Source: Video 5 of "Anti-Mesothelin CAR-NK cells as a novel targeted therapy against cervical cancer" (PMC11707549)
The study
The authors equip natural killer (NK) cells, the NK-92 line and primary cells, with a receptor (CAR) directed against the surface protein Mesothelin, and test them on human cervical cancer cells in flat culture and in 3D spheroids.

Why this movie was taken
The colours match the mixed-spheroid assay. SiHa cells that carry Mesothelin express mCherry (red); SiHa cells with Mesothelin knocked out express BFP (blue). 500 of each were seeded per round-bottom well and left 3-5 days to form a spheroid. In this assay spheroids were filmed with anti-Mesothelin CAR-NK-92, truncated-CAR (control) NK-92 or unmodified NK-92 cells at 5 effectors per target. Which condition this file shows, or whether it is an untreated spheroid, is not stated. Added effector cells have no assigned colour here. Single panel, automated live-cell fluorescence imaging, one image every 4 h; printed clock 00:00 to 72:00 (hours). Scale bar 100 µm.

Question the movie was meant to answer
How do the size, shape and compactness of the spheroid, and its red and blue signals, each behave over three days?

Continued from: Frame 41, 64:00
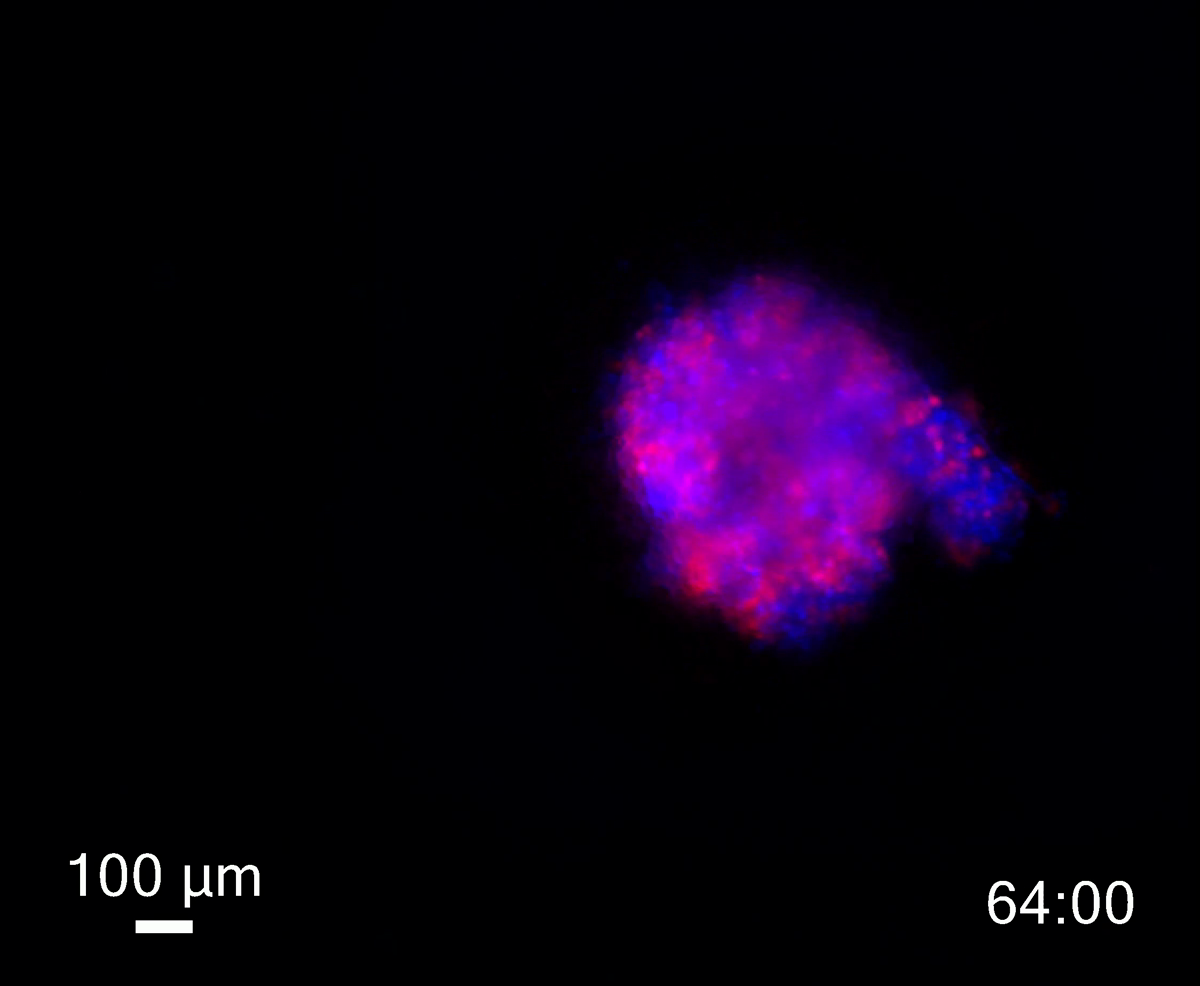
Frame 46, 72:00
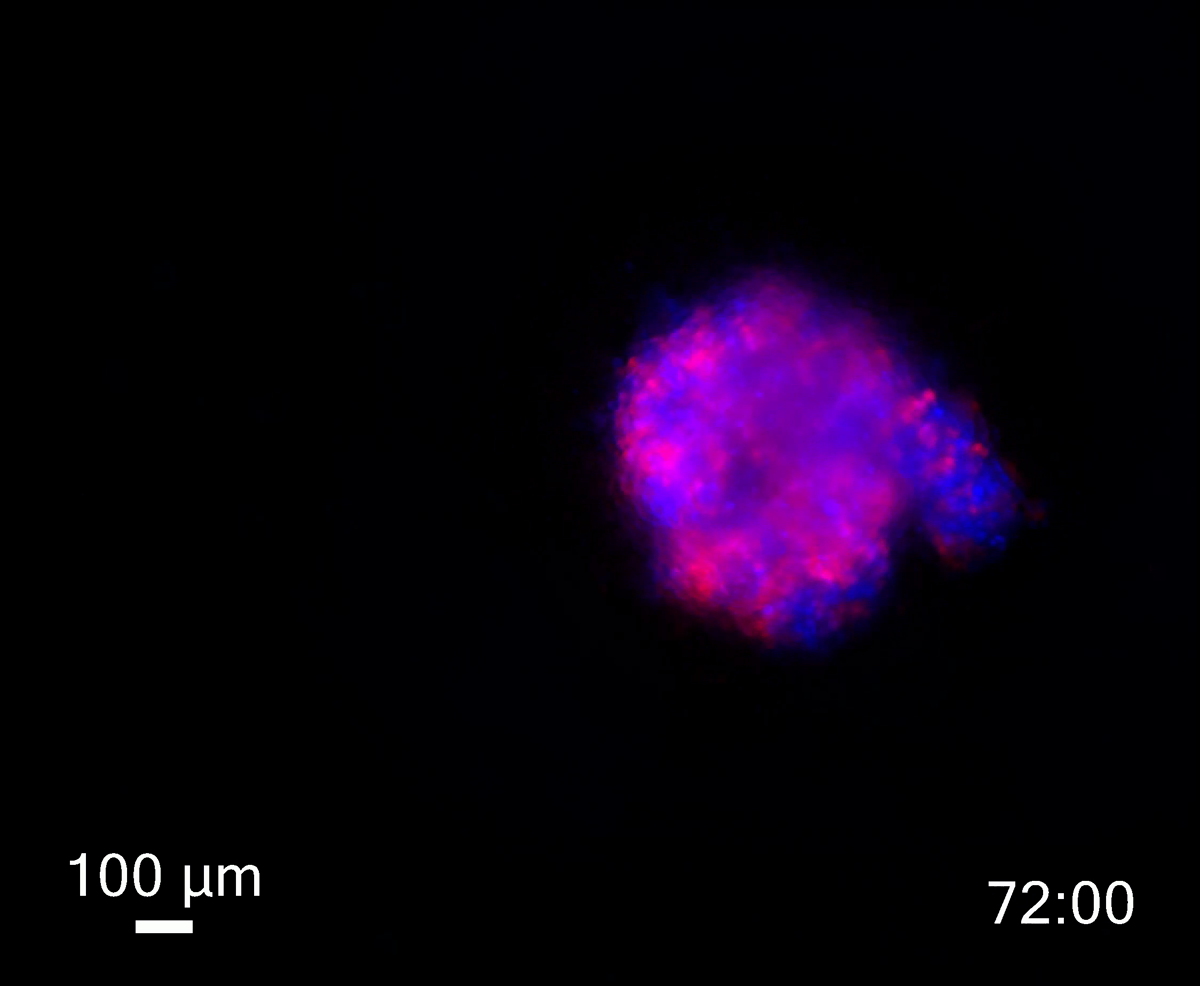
The tumour aggregate ends the three days as one cohesive body, still tightening slightly at its slowest join. Over these 8 h the outer lobe tucks toward the main mass by roughly 10-20 µm, together with the loose mCherry speck beyond its tip, and narrows the notch without closing it. Adhesion and cortical tension probably still draw the lobe in, though slight settling or rotation could contribute. The main mass keeps nearly the same size and outline while both reporters brighten by a further 6-7%.

The mCherry spots in the BFP-rich lobe persist, and the lobe's balance of the two reporters is unchanged. mCherry cells also shine strongly along the opposite flank and base. Across 72 h, the early shedding was temporary, the nodules mostly fused, and both signals rose roughly 1.8- to 2-fold, keeping a constant ratio from about 12 h on. The simplest reading is that Mesothelin-bearing and knockout cells expanded at similar rates, with more protein per cell as a possible contributor. This fits an untreated spheroid or weak control attack better than strong Mesothelin-directed killing, but it cannot identify the condition; growth could mask modest killing, the smooth, blurred core could hide deaths, and stable fluorescent protein could delay their detection.

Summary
SiHa cells hold a tumour aggregate together by cell-cell adhesion, while cortical tension probably rounds it. mCherry marks Mesothelin-bearing cells and BFP marks knockouts, so antigen-directed NK killing should deplete mCherry cells first.

At 00:00 both populations form a lobed mass with partly detached nodules. By 04:00 the whole body has turned, its margin has frayed, and dots of both kinds have scattered outward. By 16:00 most far dots are gone, and a loose fringe surrounds a broader, softer mass. The cells or fragments probably resettled, were gathered up, or died and faded.

From 16:00 to 40:00 the aggregate consolidates: the fringe draws in, nodules blend together, a satellite merges with the outermost nodule, and the outer lobe bridges to the main mass. By 52:00 this join is broad. The outline changes little afterwards, although cells still rearrange and the lobe tucks in slightly by 72:00. Throughout, mCherry and BFP signals climb together, roughly 10-15% every 12 h, inside a nearly fixed outline. The aggregate ends cohesive, brighter and not spherical. Parallel growth of both populations is the simplest reading and argues against strong selective killing, but does not identify the condition.

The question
The movie answers most of this. Size: the footprint of mass and nodules grows from about 0.25 mm² (00:00) to 0.33 mm² (16:00), mostly by loosening, then slowly to 0.37 mm² (72:00); the main mass goes from about 520 by 600 µm to 555 by 690 µm. Shape and compactness: separate nodules (00:00) become a rounded body with one attached lobe (40:00, 52:00, 72:00), with fewer gaps and a tighter margin. Signals: mCherry rises about 1.8-fold and BFP about 2-fold over 72 h, at a constant ratio from about 12:00, including in the BFP-rich outer lobe. In the paper's other mixed-spheroid movie (Video 6), mCherry instead falls by about a third from its peak near 36:00 while BFP doubles, so selective loss is visible in this assay and is absent here. Overlap, focus, protein accumulation and unknown display scaling prevent cell counts, and unlabelled effectors and deep deaths cannot be seen.

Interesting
1. Both populations scatter by 04:00 while the whole aggregate turns by about 14 degrees. The other mixed-spheroid movie shows a similar scatter and a turn of about 10 degrees, so this is not peculiar to one spheroid and is probably a disturbance, such as an addition to the well. The scatter is clear; its cause is uncertain, and early attack in both wells remains possible. Labelled NK cells, a caspase reporter, a medium-only addition and imaging every few minutes would separate these.

2. The outer lobe fuses by 40:00–52:00 yet remains BFP-rich and distinct at 72:00, although its inner mCherry seam breaks up. Adhesion may join nodules faster than cells exchange neighbours, with dense packing stalling full rounding; SiHa spheroids were also flat rather than compact in another study (PMC11640617). I am fairly confident of limited mixing between lobe and main mass, less of the mechanism. Nuclear tracking in 3D, with myosin or cadherin inhibition, would test it; swapping the fluorophores would test for a Mesothelin effect.

3. The centre is dimmer than the flank by 72:00, but it has brightened in both reporters since 24:00, so it is lagging rather than losing signal. At this size, poor oxygen supply could slow growth or fluorophore maturation, but light scattering, focus or a thinner pile could look the same. Confidence is low. Cleared sections stained for hypoxia, proliferation, cleaved caspase-3 and NK cells would distinguish them.

